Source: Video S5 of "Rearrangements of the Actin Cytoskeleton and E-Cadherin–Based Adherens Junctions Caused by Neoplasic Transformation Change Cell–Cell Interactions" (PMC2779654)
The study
The authors compare IAR-2, a nontransformed epithelial cell line from rat liver, with transformed lines derived from it. They examine the actin cytoskeleton, E-cadherin-based junctions, and how cells behave when they touch one another.

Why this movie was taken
It follows colliding cells of the IAR-6-1 line, transformed with the chemical carcinogen dimethylnitrosamine; a companion movie shows nontransformed IAR-2 cells. IAR-6-1 cells still make E-cadherin and form monolayers. A narrow wound (about 100 µm) was scraped in a monolayer with a needle, and cells were left about 3-4 h until those from the two sides began to meet. No drug treatment is mentioned. Single panel, transmitted light with the relief look of differential interference contrast (DIC); no fluorescent marker is shown. One image every 15 s for 28 min, with a clock in minutes printed at top right. There is no scale bar in the frames.

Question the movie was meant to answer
How do the edges of these cells behave before, during and after they meet, both where they touch and at edges that remain free?

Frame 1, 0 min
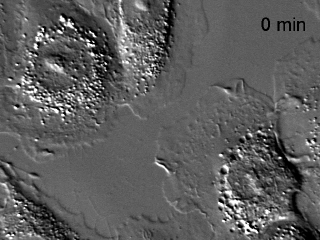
These are carcinogen-transformed rat liver epithelial cells closing a scraped wound, caught as the fronts from its two sides come within reach of each other. Each cell keeps its nucleus and granular organelles in a thick central body; the round droplets beside the right-hand nucleus are probably lipid or endocytic vesicles. Toward the wound it spreads a thin, organelle-poor lamella. In migrating epithelial cells generally, branched actin polymerization pushes such an edge forward, adhesions to the substrate hold it, and myosin pulls back. When two edges meet, E-cadherin on opposing membranes can bind and, through catenins, reorganize actin, often quieting protrusion locally and building a stable junction. IAR-6-1 cells still make E-cadherin, so the movie tests whether contact still changes edge behaviour, and whether free edges stay active.

At present the cells bordering the gap are spread and apparently protrusive. The right-hand cell sends a broad lamella into the wound, with sharp-relief folds on its free margins that are probably ruffles, while the cells opposite have thinner, scalloped borders. Bare substrate remains between them, though the lamellae nearly meet between the upper cells and the right-hand cell; whether they already touch there cannot be told from one frame.

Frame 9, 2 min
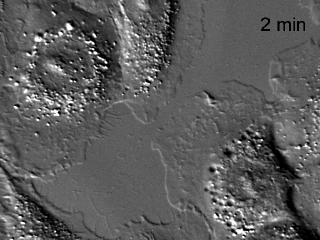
The free edges are working in short cycles of protrusion, ruffling and flattening, within about a minute and out of step from place to place, which suggests locally regulated actin assembly and contraction. The upper-left cell's lamella pushed down within the first minute and appears to have met the lower-left cell's border, while nearby its margin drew into a concave arc crossed by fine spikes, probably retraction fibres on adhesions. The right-hand cell raised a thick ruffle on its upper margin, then flattened it to a thin edge; its wound-facing margin lost its folds and smoothed, advancing only at its upper corner.

An existing contact is not quiet either: membrane folds rose along the right-hand cell's border with its far-right neighbour and swept onto the neighbour's lamella before fading. A tightly held junction would normally damp this, so adhesion there may be loose, though overlapping lamellae could look similar. Across the wound, a narrow smooth channel still appears to separate the right-hand cell from the upper cells, so those two fronts have probably not yet met.

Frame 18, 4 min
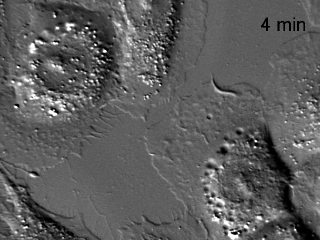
The right-hand cell is reorienting its spreading and has apparently made its first contact across the wound. The upper corner of its wound-facing margin pushed on toward the tip of the upper cells' lamella, while its lower corner folded for about a minute and then withdrew, leaving fine spikes like retraction fibres. Protrusion and retraction thus coexist along one edge. The narrow bare channel between the two sides closed by about 4 min, but at its upper end, where the upper cell's border meets the right-hand lamella. The corner itself still stops about a quarter of a nuclear width short of the opposing tip, so bare substrate runs in between them. Neither margin has retreated sharply, but it is too early to tell whether E-cadherin is building a junction.

The upper-left cell's concave margin drew back, lengthening its spikes; this supports their being retraction fibres, with contraction pulling against remaining adhesions.

The free upper margin of the right-hand cell stays active: successive ruffles rose and swept inward, then a thick, curled fold lifted late. A round vesicle appeared in the lamella behind it, possibly a macropinosome closed from a ruffle. Along its neighbour's border, the earlier folds have faded, so activity there is intermittent.

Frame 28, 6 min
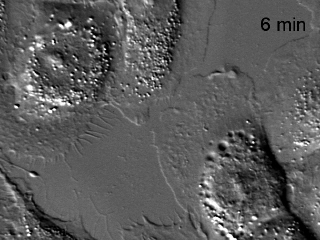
The right-hand cell keeps working its free upper margin even though its lamella now meets the upper cell. The thick curled fold collapsed within about 15 s and a thin lamellipodium spread past it, then new small folds rose as the edge moved on, ending in another thick ruffle. The net result is an advance into open wound, so any damping of protrusion by contact does not reach this edge.

Its wound-facing margin did the opposite, drawing back slightly and losing its folds to form a smooth, shallow arc, probably under contractile tension. Its upper corner withdrew too, so although the upper cells' tip crept forward as a smooth-edged lobe, the two have not joined: a narrow inlet of bare substrate still runs up between them toward the contact above. The upper cell's border facing this inlet carries a row of fine striations, probably short retraction fibres.

The vesicle behind the upper margin travelled toward the nucleus and shrank, supporting a macropinosome that is maturing, though a change in focus could also make it look smaller. The upper-left cell's lower borders kept withdrawing, leaving a fringe of fine spikes toward its lower-left neighbour; the apparent contact there is probably weak or only partial.

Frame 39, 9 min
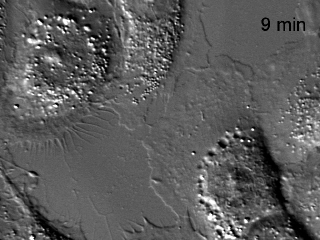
The cells on the two sides of the wound are gaining a second point of contact, and the right-hand cell has resumed spreading on both free sides. At about 7.5-8 min the upper cells' lobe met the right-hand cell's upper corner, closing the inlet between them into a small pocket that still looks bare. The fronts thus touch above and below a gap rather than along a continuous junction. The fine striations on the upper cell's border lengthened over this pocket, which fits retraction fibres on the substrate; without actin or E-cadherin labels, they cannot be called junctional bundles.

The thick ruffle on the right-hand cell's upper margin collapsed by about 7 min and a flat lamellipodium spread past it. By about 8 min that edge reached the upper cell's border, forming a corner; it then advanced little and raised no new thick ruffle. Local damping by contact is possible, but a minute is short for a cell that already pauses between ruffles.

Its wound-facing margin, smooth and retreating before, bulged outward and became irregular, so actin-driven protrusion probably again exceeds contraction there. Contact has not immobilised the adjacent free edge.

The upper-left cell kept withdrawing, fanning out longer retraction fibres still anchored at their tips.

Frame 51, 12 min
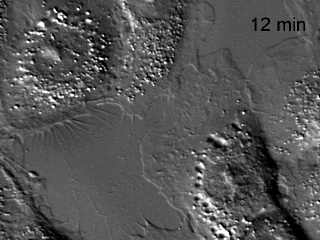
The younger part of the contact is already coming apart, while the right-hand cell keeps spreading and the upper cells give ground. From about 10 min the upper cells' lobe drew back from the right-hand cell's corner, leaving short spikes along its edge, probably retraction fibres. By about 11 min the pocket between them had opened to the wound again. The contact higher up appears to hold. Any adhesion at the lobe was therefore too weak to resist withdrawal, or had barely formed.

The new curved edges here are probably the facing borders of the two cells: the upper cell's striated border smoothed into a continuous rim, and the right-hand cell's margin edged in from the other side. Their relief fits a bare space between them better than overlap. No straight, stable junction line has formed.

The right-hand cell's wound-facing margin stayed active, with the middle pushing out, smoothing near 11 min, then becoming irregular as it edged forward again. Its upper margin kept changing shape, with small folds and a modest advance beside the upper cell's border, which weakens the earlier suggestion of contact damping there.

The upper-left cell's margin also drew back, leaving longer, converging retraction fibres; contraction probably still exceeds protrusion there while distal adhesions hold.

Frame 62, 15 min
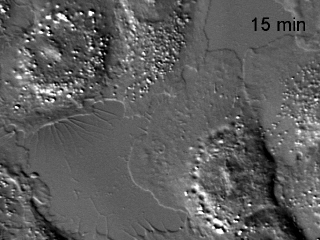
The right-hand cell keeps advancing into the wound on its free side after more than ten minutes of apparent contact, and the contact beside it has been remade. At about 13-14 min the upper cells' lobe pushed forward again and met the right-hand cell's corner, re-enclosing a small smooth pocket. Detachment and re-contact within a few minutes suggest that protrusion here was never switched off and that no firm junction holds the edges.

The middle of the right-hand cell's wound-facing margin pushed out unevenly, then bulged most in the last minute into a smooth, convex lamella, probably driven by actin assembly there; adhesion to the upper cells has not silenced this edge. Its upper margin folded and flattened with little net gain.

The bare wedge above is now shrinking from its sides. The upper cell spread toward it, and late in the interval the far-right neighbour extended a flat lamella up against the right-hand cell, giving a sharper border between them. Folds lower on their shared border rose and faded again, so this contact remains only intermittently quiet.

Across the wound, the lower-left border has begun to spread small, ruffling lobes and a thin lamella toward the upper-left cell, which still hangs on its converging retraction fibres.

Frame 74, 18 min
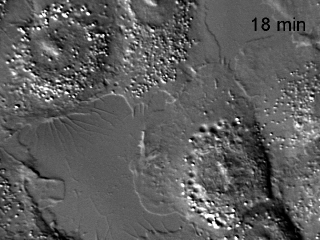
The right-hand cell is changing where it protrudes: its upper margin, squeezed between two neighbours, draws back, while its wound-facing margin stays vigorous. The upper margin shrank from about 16 min, leaving short spikes that are probably retraction fibres, as the upper cell and far-right neighbour spread in from either side. They are probably taking over its space, possibly overlapping it, so contact here coincides with retreat rather than immobilisation.

The wound-facing edge folded, withdrew and raised a thick ruffle by 17 min, then sent a smooth lamella forward at its lower end, netting an advance there despite slight retreat higher up. Beside it the remade contact opened again: from about 15.5 min the upper cells' lobe pulled back, leaving a comb of parallel strands. These end on bare substrate short of the right-hand cell, so they are probably retraction fibres held by substrate adhesions rather than links between the cells.

The lower-left border first spread its upper lamella close against the upper-left cell's fibres by about 16-17 min, then drew it back by 18 min as a flat, squared lamella pushed into the wound lower down. Contact there is again brief.

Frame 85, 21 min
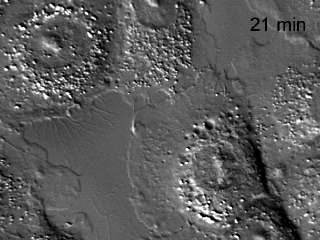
The cells keep renewing their protrusions despite repeated contacts, and the lower-left cell now joins in strongly. Its squared lamella folded and partly withdrew near 19 min, then spread well beyond its former edge into the wound, also filling some of the space toward the upper-left cell. That collapse and re-extension suggests renewed actin assembly on firmer adhesions, and it may restore the contact that earlier loosened.

The right-hand cell pushed out the upper part of its wound-facing margin, curled it back into a thick ruffle by about 20 min, then sent a smooth lamella past it. By about 20.5 min this lamella reached the tips of the upper cells' strands, so the fronts touch again after several minutes apart. The strands had lengthened as the upper cells' margin arched back above them, as retraction fibres do when their outer ends stay anchored. Protrusion by one cell into the other's fibre field thus remade the contact, without a straight junction forming.

Along its far-right neighbour's border, folds again rose near 20 min and moved onto the neighbour's surface before fading, so even established contact remains intermittently active. The upper-left cell still holds its retraction fibres.

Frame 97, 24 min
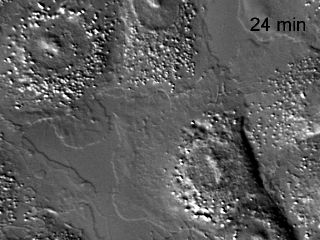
The upper-left cell has switched from long retraction to rapid spreading. A thick fold worked at the corner of its margin until about 23 min, then a flat, rounded lamella swept out within about a minute across the ground held by its retraction fibres. Actin assembly has probably overtaken contraction there, perhaps helped by the fibres' surviving adhesions, so the earlier withdrawal was a phase rather than lasting inhibition by contact.

The right-hand cell's ruffle beside the contact moved inward and faded, and its wound-facing margin advanced while further folds rose behind it. The upper-left lamella now seems to abut this edge, filling most of the arched gap between them, though overlap is possible. With the lower-left cell also advancing, the bare substrate is closing from three sides.

Along the far-right neighbour's border, folds rose near 22 min and subsided. The neighbour's granules then lay closer to the border, whose upper part sharpened, but without a junction marker this cannot be read as a maturing adhesion.

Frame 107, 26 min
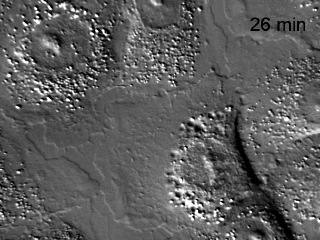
The cells have nearly sealed the wedge of bare substrate in the wound, with protrusion continuing up to the moment the fronts meet. The upper-left lamella kept spreading and met the lower-left cell's border by about 25 min. The right-hand cell's wound-facing margin pushed forward more slowly and reached the same border by about 26 min, leaving a small pocket between the three and a narrow bare strip below their meeting point. The meeting edges remain irregular, so a straight junction has not yet formed; apposition and slight overlap still look alike.

At the older contact, the strands have disappeared as the right-hand cell's upper margin rose into the arched bay beneath the upper cells. The two rims still lie in the order expected of a closing seam, with the upper cells' rim above the right-hand margin; whether a thin lamella covers the band between them is unclear, so overlap is possible but not shown.

The right-hand cell's body also shifted slightly toward the wound, and its border with the far-right neighbour bowed the same way, probably through pulling by its front, pushing by the neighbour, or both. Small folds flared along that border and subsided. The upper wedge is closing too, as the upper cell and far-right neighbour extend toward each other.

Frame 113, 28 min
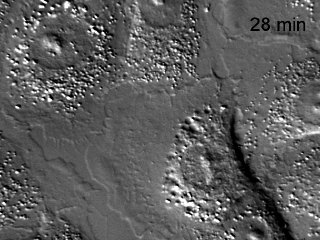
The cells have not locked into a stable seal by the end of the movie: the upper-left cell lost part of its new contact while the right-hand cell kept spreading. After meeting the lower-left cell's border, the upper-left lamella drew back by about 27 min, leaving a comb of short spikes, probably retraction fibres, and widening the pocket between them. The near-seal at 26 min was therefore partly temporary, suggesting that any new E-cadherin adhesion there was too weak to resist contraction.

The right-hand cell's wound-facing margin smoothed and moved further against the lower-left cell, probably by continued actin assembly, with overlap possible. At its older contact, internal folds flattened as its lamella kept an arched edge against the upper cells, with no straight junction line.

The upper wedge narrowed to a rounded tip where its neighbours converge. Along the far-right border, a small swelling rose late, so even this older contact remains mobile. Throughout, contact has altered protrusion locally and briefly without arresting free edges.

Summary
These transformed epithelial cells close a wound by spreading thin lamellae from their thick, granular bodies. Actin assembly probably drives the edges forward, while contraction and adhesion set when they stall or withdraw. Before contact (0-4 min), free margins cycled through protrusion, ruffling and flattening, out of step along one cell. The right-hand cell apparently met the upper cell at about 4 min. Beside this, a second contact with the upper cells' lobe was made at about 7.5 min, lost by 11 min, remade at 13-14 min, lost again from about 15.5 min and remade near 20.5 min. The right-hand cell's wound-facing margin first smoothed and drew back, then bulged from about 9 min and kept advancing, and its nucleus ended about one nuclear width nearer the wound. Its upper margin, squeezed between two neighbours, shrank from about 16 min. The upper-left cell withdrew on long retraction fibres for about 20 min, then spread rapidly by 24 min, while the lower-left border extended lobes from about 12-15 min and spread strongly from 19 min. The fronts nearly sealed the lower gap at 26 min, but the upper-left lamella partly withdrew by 28 min, so closure was still reversible.

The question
The movie answers much of this. Free edges protruded and ruffled before contact (0-4 min) and kept doing so afterward, even beside the contact (6, 15, 21 min), so contact did not cause lasting arrest of nearby free edges. Touching edges stayed unstable: the lobe contact opened and closed repeatedly (7-21 min), with a bare pocket and retraction fibres beside it, and another new contact loosened by 28 min. No straight, stable border formed across the wound. Overlap is not clearly shown; where the edges resolve before about 24 min, their relief fits a narrow gap. DIC cannot show E-cadherin or actin. In other work, contacts between IAR-6-1 cells were unstable and could break [PMC11083118], and transformed IAR cells had dynamic, discontinuous radial junctions in place of stable linear ones [PMC4514802]; both fit what is seen here. The authors' legend to the companion IAR-2 movie instead reports inhibited protrusion at the contact and fewer lamellipodia at free edges within 15-20 min. One collision per line cannot by itself assign the difference to transformation.

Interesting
1. The upper-left cell re-spread across its own retraction-fibre field at 23-24 min. Retained adhesions may guide quick recovery. The re-spreading is clear, the guidance a guess. Imaging paxillin and actin, or cutting fibres by laser, would test it.

2. The right-hand cell's upper margin shrank between its neighbours while its wound-facing margin advanced (16-21 min). Lateral crowding may redirect protrusion through Rac or membrane tension, but the coincidence could be chance. I am moderately confident of the pattern, not the cause. A Rac biosensor across many cells, with removal of one neighbour, would test it.

3. Folds repeatedly rose and faded along the right-hand cell's established border with its far-right neighbour (2, 15, 20-22 and 26 min). Membrane may ruffle above an adhesion that persists below, or the adhesion itself may loosen intermittently. The recurrence is fairly certain, its origin unknown. Z-stacks of labelled E-cadherin and membrane would distinguish these.

